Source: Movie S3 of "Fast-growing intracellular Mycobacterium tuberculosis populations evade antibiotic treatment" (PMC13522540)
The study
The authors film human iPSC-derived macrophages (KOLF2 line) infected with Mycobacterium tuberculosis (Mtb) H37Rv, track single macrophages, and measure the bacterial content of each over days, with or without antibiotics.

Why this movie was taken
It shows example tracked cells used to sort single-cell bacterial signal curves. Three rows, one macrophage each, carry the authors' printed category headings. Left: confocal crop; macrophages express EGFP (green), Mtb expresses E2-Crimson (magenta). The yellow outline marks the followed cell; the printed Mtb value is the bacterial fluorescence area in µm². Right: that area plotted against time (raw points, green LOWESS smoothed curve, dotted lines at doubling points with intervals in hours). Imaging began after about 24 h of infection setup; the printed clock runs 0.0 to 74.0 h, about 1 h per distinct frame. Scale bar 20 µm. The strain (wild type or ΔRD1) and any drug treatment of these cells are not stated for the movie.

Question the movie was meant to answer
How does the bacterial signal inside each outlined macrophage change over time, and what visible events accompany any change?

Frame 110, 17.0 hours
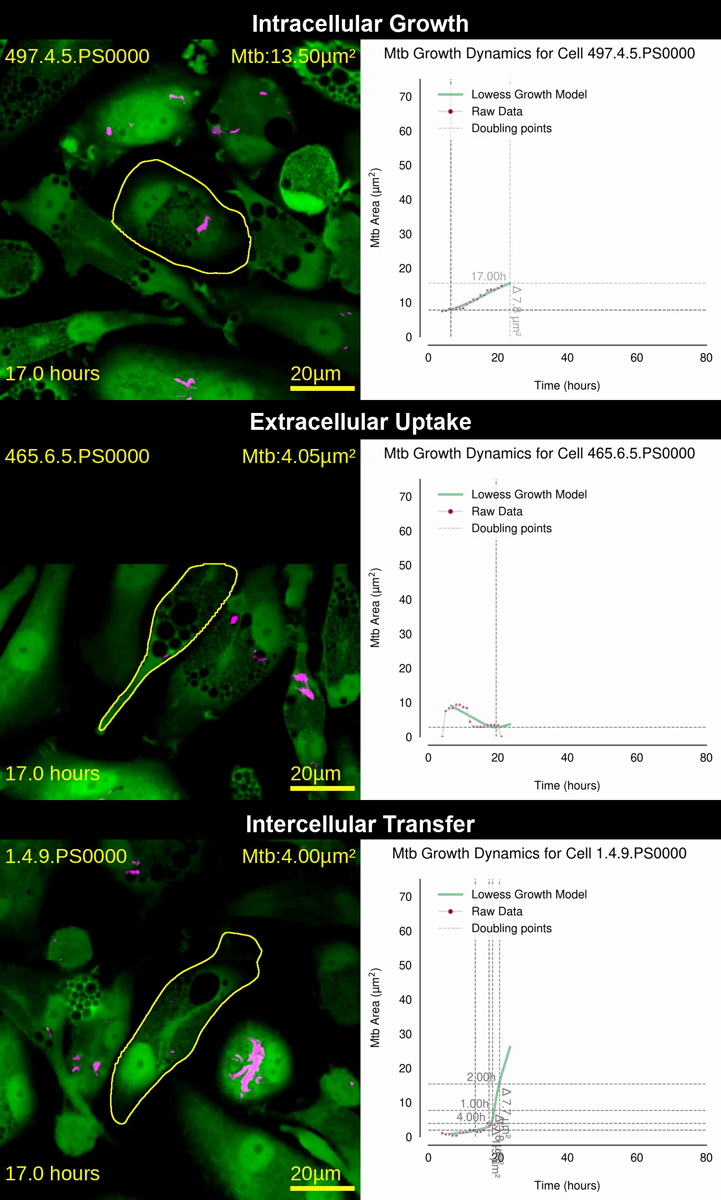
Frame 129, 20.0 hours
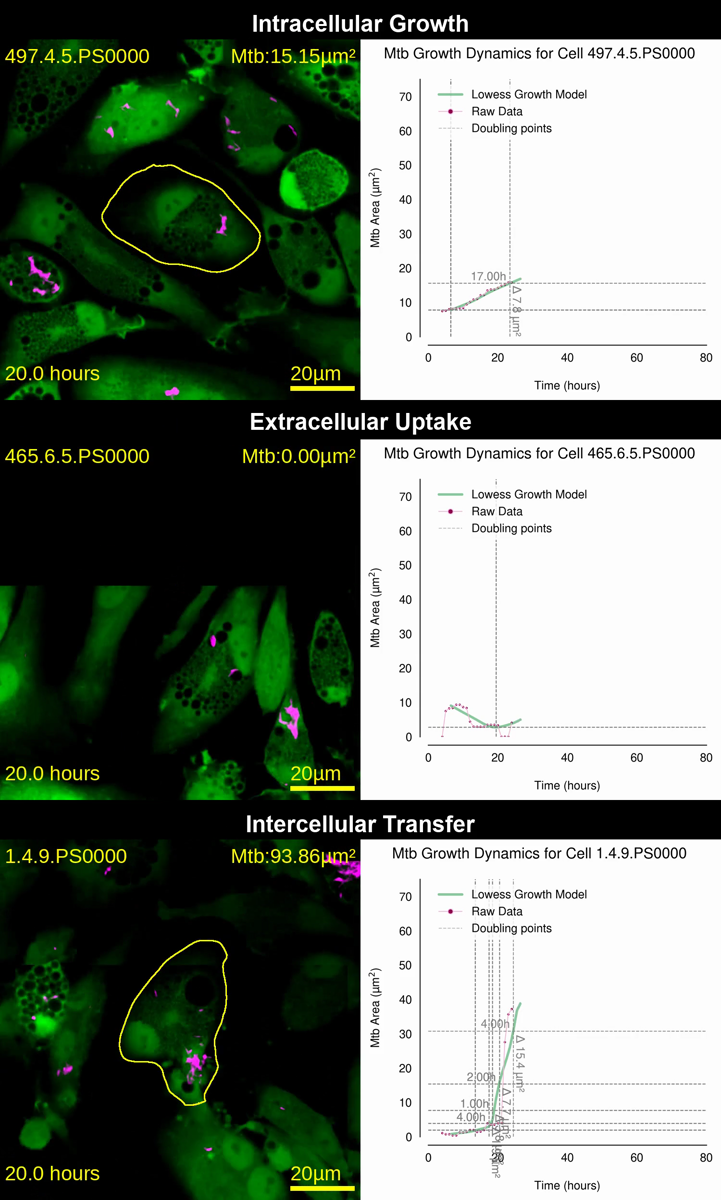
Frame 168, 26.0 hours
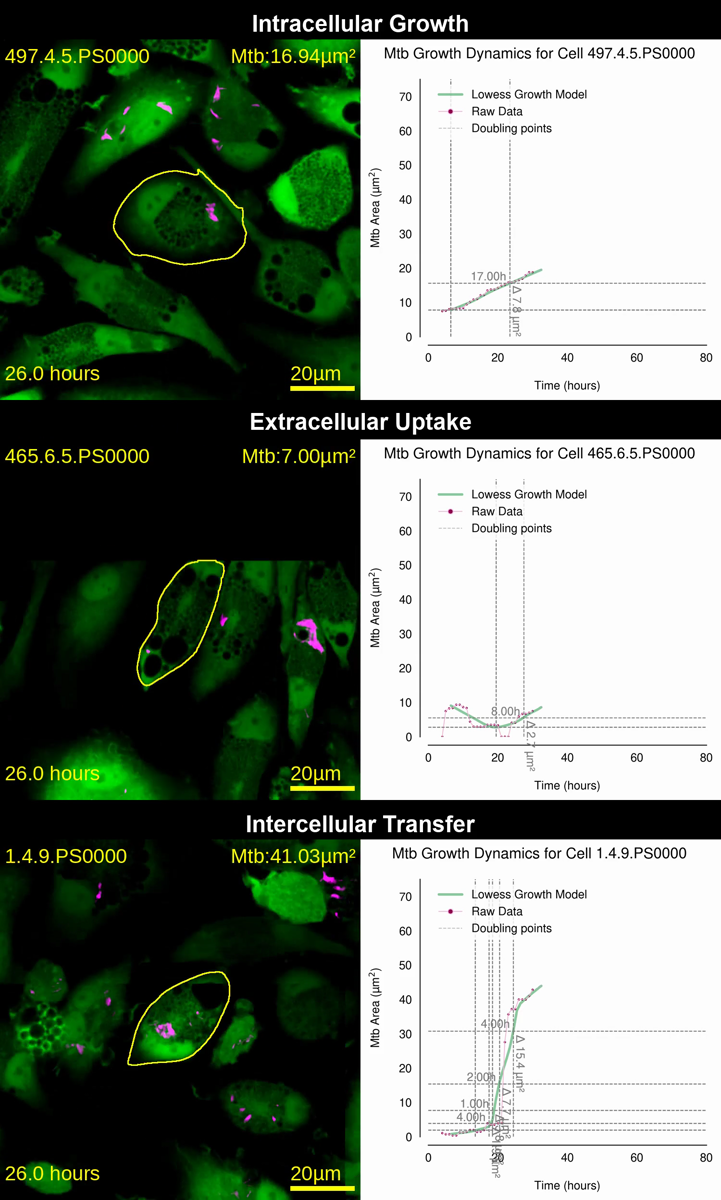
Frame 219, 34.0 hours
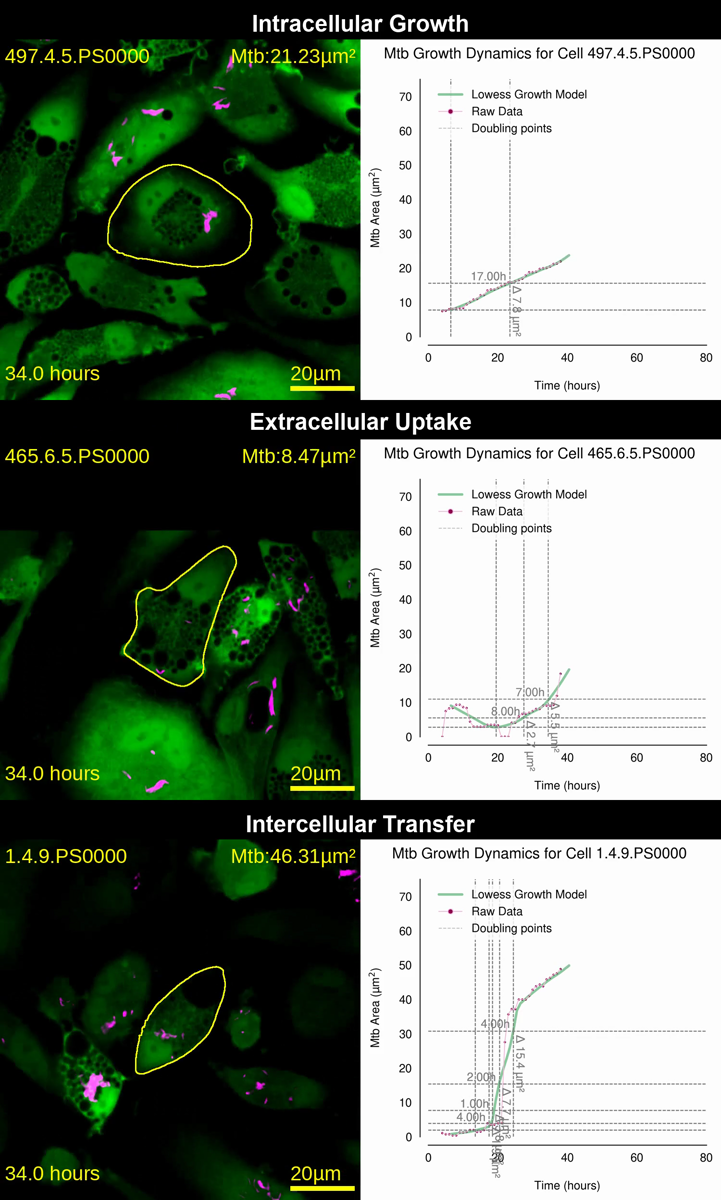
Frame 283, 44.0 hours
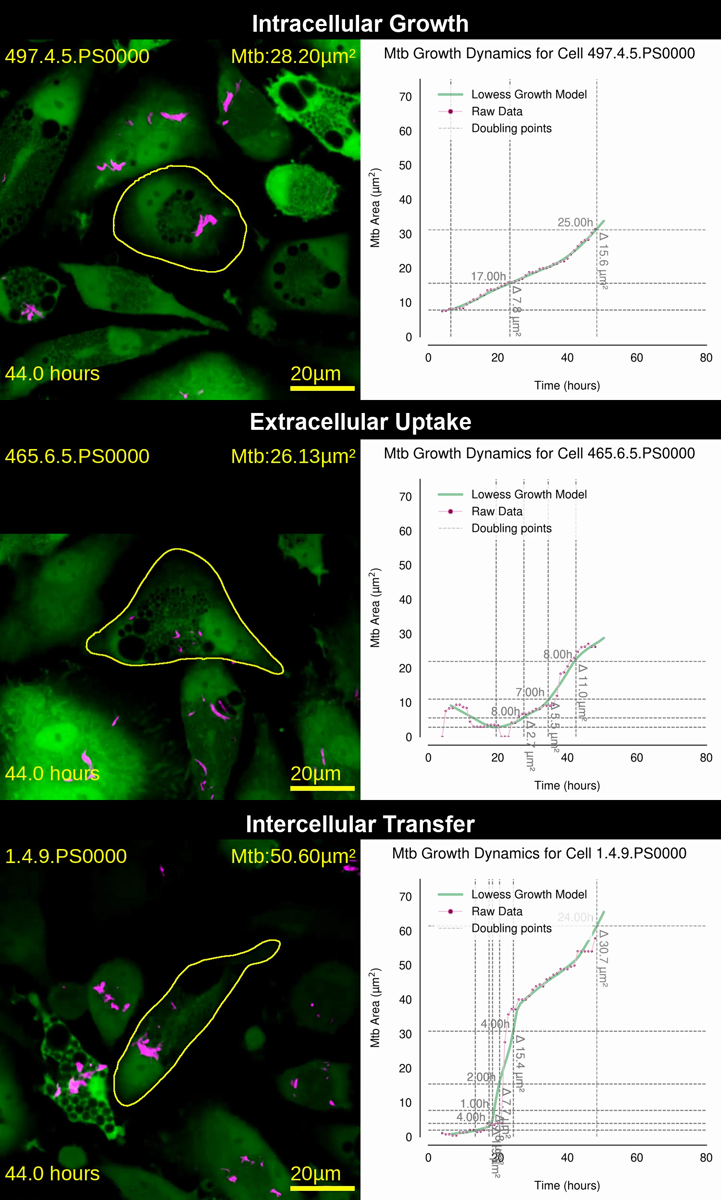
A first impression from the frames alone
Transferred Mtb seems to pause for about 10 h before growing, and the pause ends as its tight cluster loosens. Seen: after the uptake step the readings are flat, 42.51 (23 h), 40.00 (25 h), 41.03 (26 h), 40.00 (27 h), 42.86 (29 h), 43.83 (31 h) and 40.05 µm² (33 h). They then rise to 46.31 (34 h), 49.30 (35 h) and 56.50 (40 h), and reach 123.48 by 74 h. The notes averaged across this, giving about 31 to 33 h per doubling; from 34 h alone it is about 28 h. During the flat period the cargo is one compact cluster in the cytoplasm, and around 33 to 37 h it loosens into separate rods. Inference: the corpse-derived phagosome may hold the bacteria in check (arrest, or killing balanced by division) until its membrane fails and frees them. Against this, single readings scatter by 10 to 20%, and dispersal alone raises projected area because stacked bacteria separate.

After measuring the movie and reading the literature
No clear growth pause after bacteria change hosts
In the one macrophage shown taking tuberculosis bacteria from a dying neighbour, an apparent ten-hour stall came largely from reading 7 of 11 hourly values; all 11 suggest a slow, noisy rise, though this one cell cannot rule out a short lag.

When a macrophage loaded with tuberculosis bacteria broke up, the outlined neighbour took in part of its cargo. Printed area went from about 2 um2 at 19 h to 28 at 21 h and 43 at 23 h, with a false 94 at 20 h when the outline included the corpse. The first reader then saw ten flat hours, ending as the cluster loosened. This is one cell, the only labelled transfer in the movies opened.

First, what could not be tested: bacterial volume, other transfers aligned on uptake, and membrane damage. One test came out against me: magenta summed in the displayed image falls over 23-33 h and rises steeply over 33-43 h. It changes too fast for growth alone and disagrees with the printed area, which is why I trust the latter more. The bacteria fade at 32 and 34 h while bacteria outside the outline do not, so a local shift out of the plane is possible, but whole-field defocus is not supported.

The reader's numbers are right. The stills skipped 24, 28, 30 and 32 h, three of which are high. The seven sampled hours have a slope of 0.0009 per hour; all eleven give 0.0111 +- 0.0060, still compatible with zero, and 0.0182 +- 0.0053 if the low value at 33 h is left out. The next ten hours, 34-44 h, are no faster (0.0125 +- 0.0048). Flat growth to 33 h fits worse than one exponential in three of four fit ranges; in 23-51 h the two cannot be separated.

Slow stretches are not peculiar to this window. The same cell is equally slow at 55-67 h. Among four comparison tracks, one is as slow for 11 hours, one is close, and two are not. Steady growth with 7% noise gives such a window somewhere in 77% of simulations, but in this particular window in only 5%.

The loosening is not a lasting event: small rods lie apart by 27-30 h, the mass looks compact at 38-40 h, and piece counts barely move. Nothing seen tests phagosome escape. Later growth may include further uptake from a vacuolated neighbour that touches the cell and merges with its outline at 52 h; no crossing was seen.

The paper plots this cell in Supplementary Fig. S1C with no plateau, but the plotted points appear median-filtered; it reports no lag in the passages read. Nearest opened work, PMC5319838, measures growth around host death, not in aligned recipients. Verdict: the ten-hour pause is not established and is mostly a sampling effect; a short lag remains possible.

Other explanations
1. Real slow phase or lag after transfer, cause unknown (about 22%). For: low early slope; best lag fit, break at 27.5 h, ties with one exponential on 23-74 h (-262.1 / -262.8); 23-51 h allows breaks from 25.5 to 33 h; displayed intensity. Against: equally slow at 55-67 h in the same cell; 23-43 and 23-47 h disfavour any lag longer than about 1.5 h (best break 24.5 h, still 2 BIC units worse). The 1 second uptake-type step, in the Extracellular Uptake row at 36 h, is followed at once by 0.0425 +- 0.0078/h, without lag; that row's earlier step at 3 h is followed by 0.018 +- 0.020/h (3-9 h) and then a fall, so it does not help either side.
2. Phagosome confinement ended by membrane failure at 33-37 h (about 2%; a special case of 1). For: only the timing. Against: loosening is not sustained and no marker exists.
3. Dispersal inflates projected area (contributor, not exclusive). For: area is thresholded, not volume. Against: detrended area and spread correlate weakly, r = 0.21.
4. Outline errors or further uptake alter later growth (contributor). For: outlines merge at 20 and 52 h; a heavily infected vacuolated neighbour touches the cell before and after 52 h. Against: no crossing seen.

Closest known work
Nearest: PMC5319838 (opened, passages read): human macrophages, single-cell Mtb growth; median doubling >100 h in live and 21.2 h in dead cells; infected dead cells are picked up by others. Same: growth before and after host death, and pick-up. Differs: no recipient curve aligned on uptake in the passages read; its one-day delay is a simulation assumption about the next pickup.
PMC5350509 (opened, passages read): in a proportion of macrophages replication is detected only after the cell becomes leaky; clump transfer or efferocytosis was followed by rapid death (unpublished there). Differs: host plasma membrane, not recipient phagosome.
PMC3220711 (opened, passages read): adding naive macrophages limits Mtb, but through a soluble factor acting on the dying donor, without contact and without full engulfment. Differs: it does not show restraint inside a recipient.
PMC13522540 (opened): this cell plotted; no lag reported.
PMC10159855: abstract opening only, phagosomal and cytosolic replication in the same type of macrophage.
Left as new: nothing established; only the open question of a short lag in recipients.

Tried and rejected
Fits of one exponential, flat-then-exponential and two slopes; four fit ranges; sliding 11-h slopes in 5 tracks; noise simulation (independent errors assumed); all 7-of-11 subsets; leave-one-out. My segmentation follows the printed area in the intrinsic row (r = 0.995), less in the transfer row (r = 0.89) and fails in the uptake row (low, erratic areas despite r = 0.86), where I used printed values only. In the transfer row my area also falls and then rises (23-33 h -0.043 +- 0.030; 33-43 h +0.096 +- 0.019/h). I give it less weight because it swings two- to threefold between neighbouring hours while the printed value does not, but it is evidence against me.

